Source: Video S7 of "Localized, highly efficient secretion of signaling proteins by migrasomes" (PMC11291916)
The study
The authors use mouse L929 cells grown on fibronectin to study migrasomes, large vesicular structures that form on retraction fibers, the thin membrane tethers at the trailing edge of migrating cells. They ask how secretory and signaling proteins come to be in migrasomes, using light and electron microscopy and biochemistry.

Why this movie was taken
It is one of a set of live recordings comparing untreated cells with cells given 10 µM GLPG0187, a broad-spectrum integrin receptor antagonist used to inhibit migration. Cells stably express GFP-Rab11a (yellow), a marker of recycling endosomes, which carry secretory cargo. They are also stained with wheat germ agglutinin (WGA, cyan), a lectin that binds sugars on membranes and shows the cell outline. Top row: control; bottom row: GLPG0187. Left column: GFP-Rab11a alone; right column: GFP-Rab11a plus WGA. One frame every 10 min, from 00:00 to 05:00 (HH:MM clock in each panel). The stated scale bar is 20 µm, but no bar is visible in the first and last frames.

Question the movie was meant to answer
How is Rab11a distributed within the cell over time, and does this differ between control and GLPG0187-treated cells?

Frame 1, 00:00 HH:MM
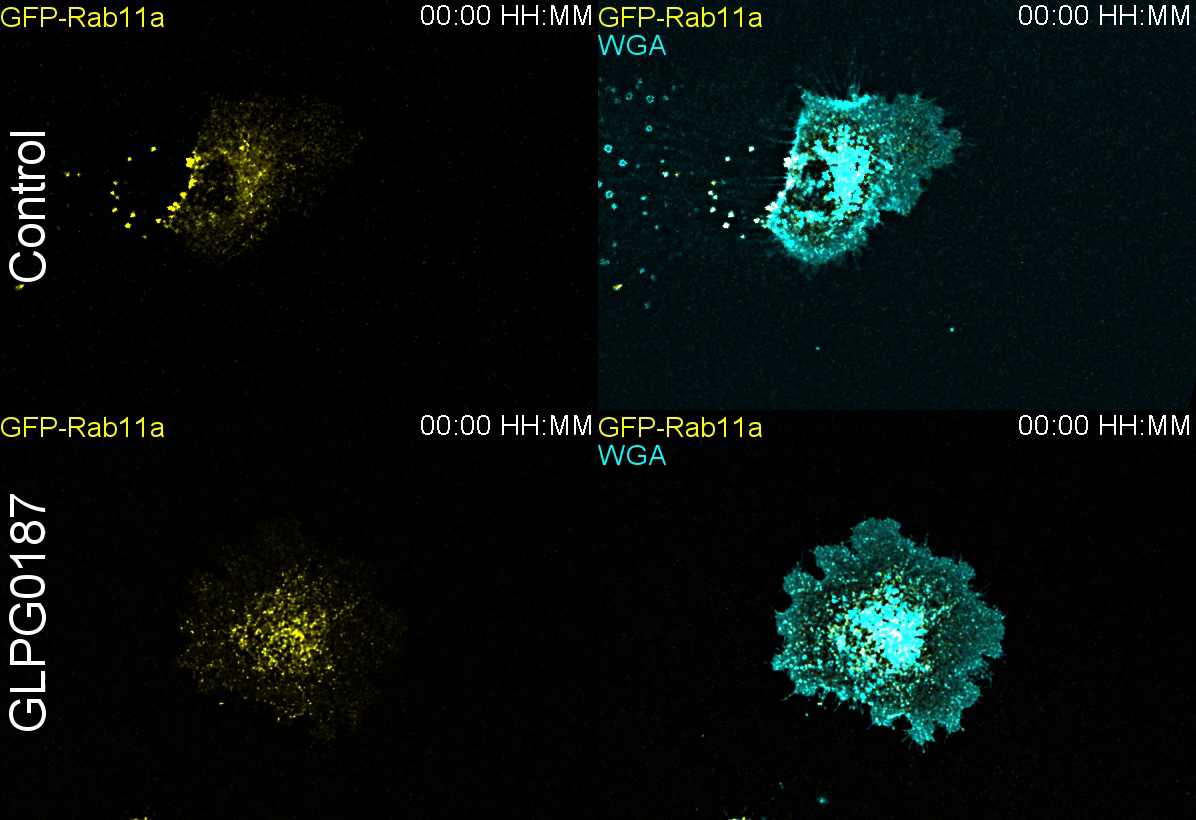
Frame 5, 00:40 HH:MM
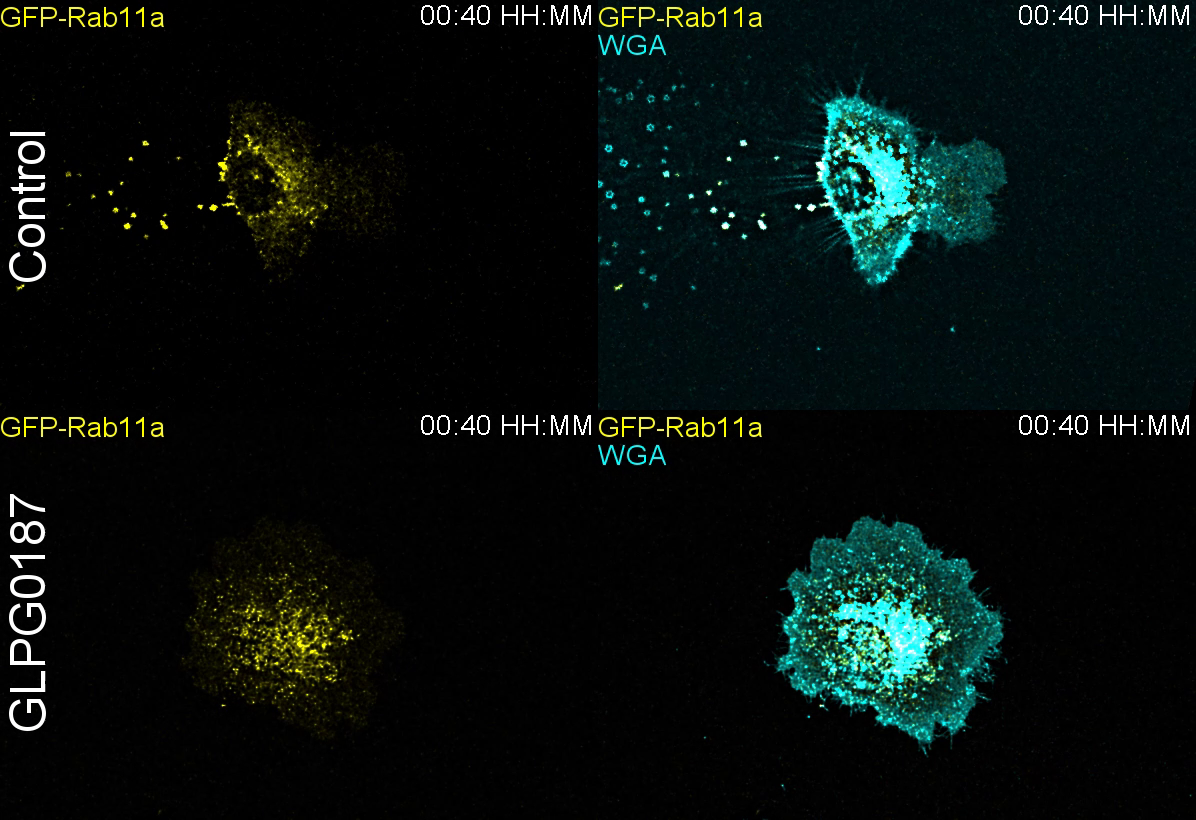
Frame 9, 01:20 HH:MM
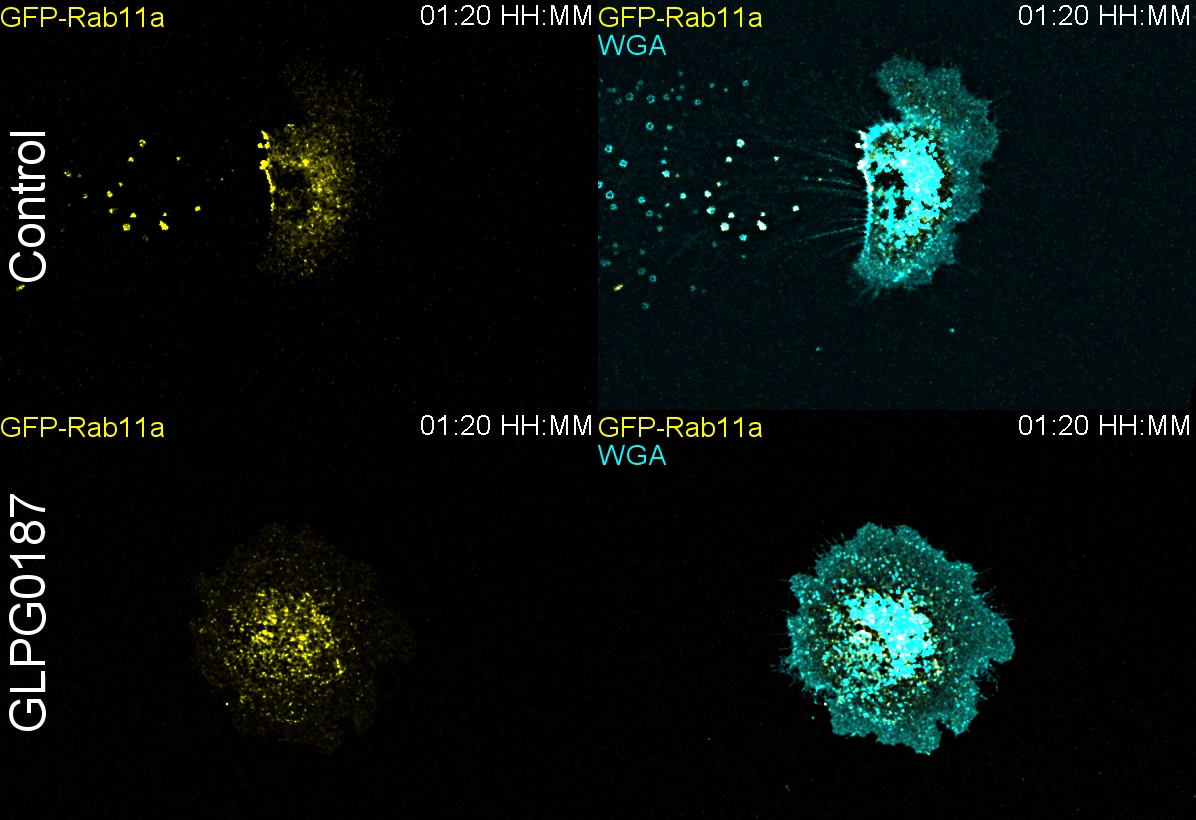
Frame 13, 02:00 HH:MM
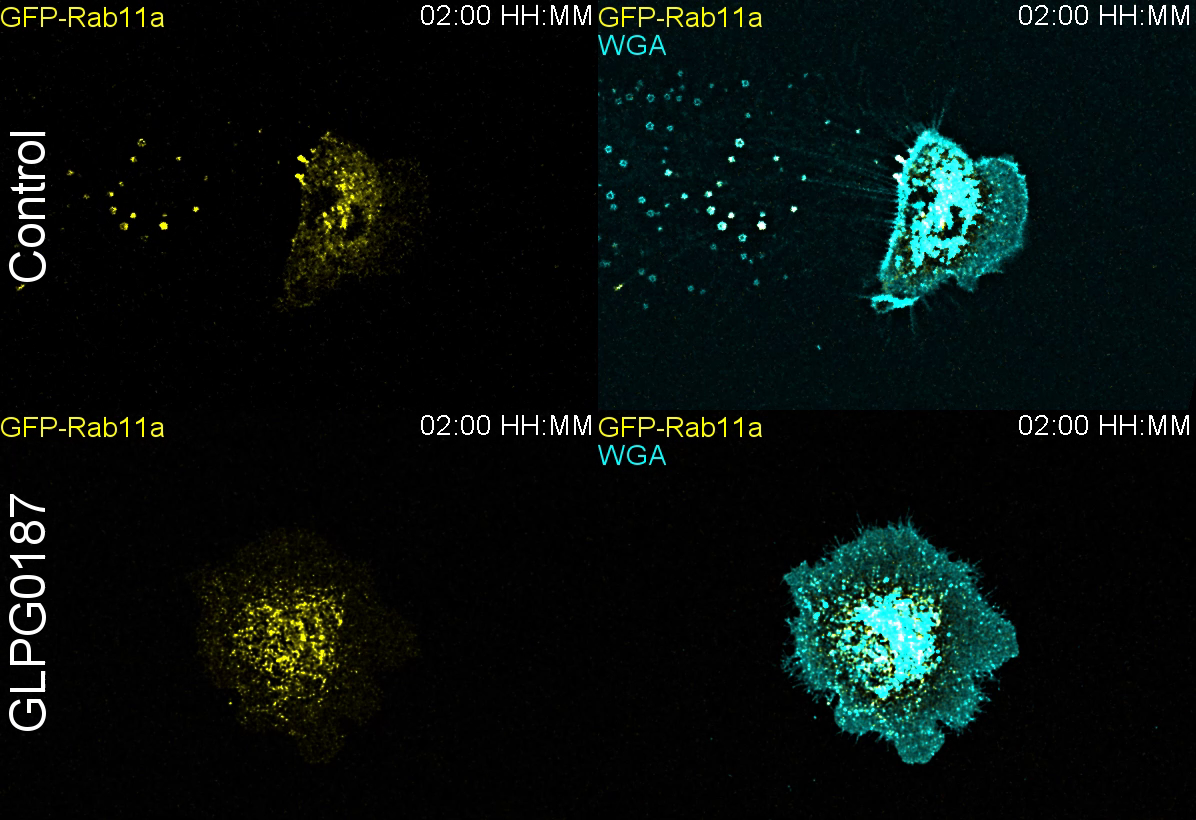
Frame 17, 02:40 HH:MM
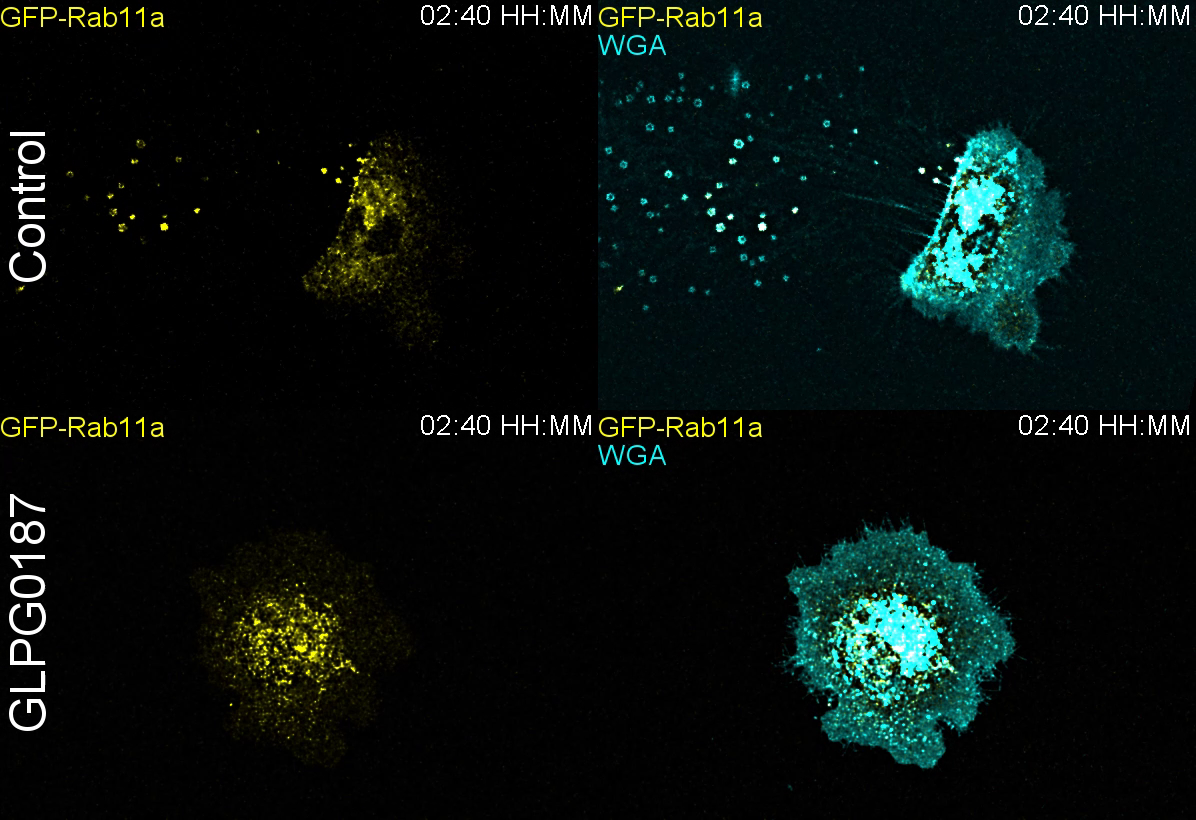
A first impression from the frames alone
One trail carries two vesicle classes: Rab11a-loaded ones made at the rear edge and Rab11a-poor ones that swell later on old fibers. Seen: Rab11a-bright vesicles come off rear clusters already loaded (around 00:30-00:40, 02:40, 04:00). Many WGA-positive vesicles appear much later at sites the edge left long before, with little Rab11a from the start. My earlier counts gave a rise from about 14 to 64 WGA vesicles while Rab11a-bright ones stayed near ten. Inference: a cell may leave cargo-loaded and cargo-poor migrasomes by different routes, so a vesicle's position and birth mode may predict whether it carries secretory cargo. Alternatives: weak Rab11a below detection, or slow WGA labelling that makes existing vesicles visible late.

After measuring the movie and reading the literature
Cell trails hold cargo-rich and cargo-poor vesicles
In one crawling cell, 37 of 37 vesicles that swelled late on the threads left behind had almost no detectable Rab11a when first seen, while 16 of 18 vesicles shed at the back edge were loaded with it.

The decisive tests cannot be run on these files: Rab11a with TSPAN4 together, imaging fast enough to see edge passage, and blocked fusion. What follows is one cell per marker.

A migrating L929 cell leaves fibers on which vesicles, migrasomes, form. The first reader saw Rab11a-loaded vesicles coming off the rear edge and Rab11a-poor ones appearing late, and proposed two routes.

The observation holds. WGA-positive vesicles outside the control cell double in five hours (34 to 70), while bright Rab11a spots change little; the faintest ones also double (13 to 28). Of 37 late vesicles, 37 had near-background Rab11a at birth in the GFP panel. Of 18 edge-born vesicles, 16 were loaded, over a wide graded range. The difference persists with WGA brightness matched and within the middle band of the trail. Two loaded vesicles first scored late were regrouped after inspection; one had slid back from the edge.

The late vesicles swell. Their normalised profile broadens from spot to ring over two hours, although a second-moment radius did not register it. Slow WGA binding is therefore unlikely. Video S6, with TSPAN4, shows fibers first and swelling afterwards.

The interpretation is only partly supported. In S6, 28 T4 vesicles that grew late and far from the cell included loaded and empty ones, so late birth did not predict low cargo. Rab8a followed position across the trail (rho -0.76). In 7 of 12 central cases it was already at the site before swelling. I prefer a single sequence: packets are placed at some sites at edge passage, and swelling follows at loaded and empty sites alike. This is inferred across two cells and two Rabs. Position does not explain S7, and edge Rab11a at passage was not clearly lower at late sites (p=0.09).

Loss with age remains a real rival. The paper reports by electron microscopy that distal migrasomes hold fewer internal vesicles and attributes this to fusion, and some loaded vesicles here dim and become ring-like. For 21 of 37 late vesicles the edge was not seen to leave. Of the 16 watched sites, 13 stayed near background before swelling; three showed weak Rab11a, and one had a bright packet beside it at passage. Loss within one ten-minute frame is not excluded.

Growth around pre-placed Myosin-5a puncta is in the paper, and in-place growth of fiber swellings is known. Figure 5c shows this cell but plots only polarization inside it. What is left as new is modest: in this cell, late-swelling migrasomes were near-empty when first seen. Fast three-marker imaging with fusion blocked would show whether they stay empty.

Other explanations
1. Two true birth routes, the reader's reading (about 20%). For: clean split in S7, also in the middle band. Against: S6 has late, fiber-born, loaded vesicles; load is graded among edge-born ones.
2. Loss with age by fusion or bleaching, the paper's reading of cargo-poor distal migrasomes (about 20% as main cause). For: several loaded vesicles dim over 5 h (e.g. 74 to 25 units) and GFP turns ring-like, others keep most (85 to 76); 21 of 37 late sites have unseen early history; 3 of 16 watched sites had weak earlier Rab11a. Against: 13 of 16 watched sites stayed near background before birth and all 37 were near-empty at first sight. Loss or sliding away between passage and the next 10-min frame is not excluded.
3. Slow WGA labelling of full-size vesicles (<5%). Against: profile broadens to a ring, T4 shows late swelling without WGA, 1 min of WGA stains fixed cells (PMC6389894).
4. Rab11a below detection: cannot be excluded; more faint Rab11a spots appear with time (13 to 28 at threshold 5).
5. Drift or focus: unlikely; shifts are small and older vesicles do not brighten together.
6. Colour leak makes Rab-bright vesicles look WGA-positive early (about 0.2 leak): possible in part, so their WGA birth time is less secure.

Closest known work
Nearest: PMC11291916 (source, opened). Same: same cells, fewer intraluminal vesicles in distal migrasomes by fixed TEM, migrasomes growing around pre-placed Myo5a puncta. Left as new: live per-vesicle history in which late-swelling migrasomes are near-empty of Rab11a when first seen, rather than shown to empty later.
PMC9950420 (opened, passages): swellings form on retraction fibers, then recruit TSPAN4 and grow. Same: in-place growth; the passages read do not treat secretory cargo.
PMC6389894 (opened): WGA labels migrasomes far more than fibers, and is kept in the medium for long movies.
PMC10397319, PMC11473597, PMC7617726, PMC10698254 (not opened, abstracts only): formation steps and reviews. No hit described late cargo-poor migrasomes; titles and abstracts only.

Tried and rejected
Against my reading: late birth did not mean cargo-poor in S6; edge Rab11a at passage was not clearly lower at late sites (p=0.09); position across the trail does not explain S7 (8 of 8 central late vesicles empty); 3 of 16 watched sites had weak Rab11a before birth, and one had a bright packet beside it at passage; faint Rab11a spots also double; second-moment radius showed no growth, probably because noise inflates it in faint spots.
Corrected: tracks 44 and 84, first scored late, are edge-born or already present; this regrouping was made after seeing their Rab11a, though each rests on an image. A first S6 pass with too small a cell mask and contaminated background (random-site 90th percentile 13 units) was redone, without a new background calibration. Left-panel values at x<54 are spoiled by the printed label; this affects old vesicles only. The S6 strips were chosen by highest and lowest Rab8a.

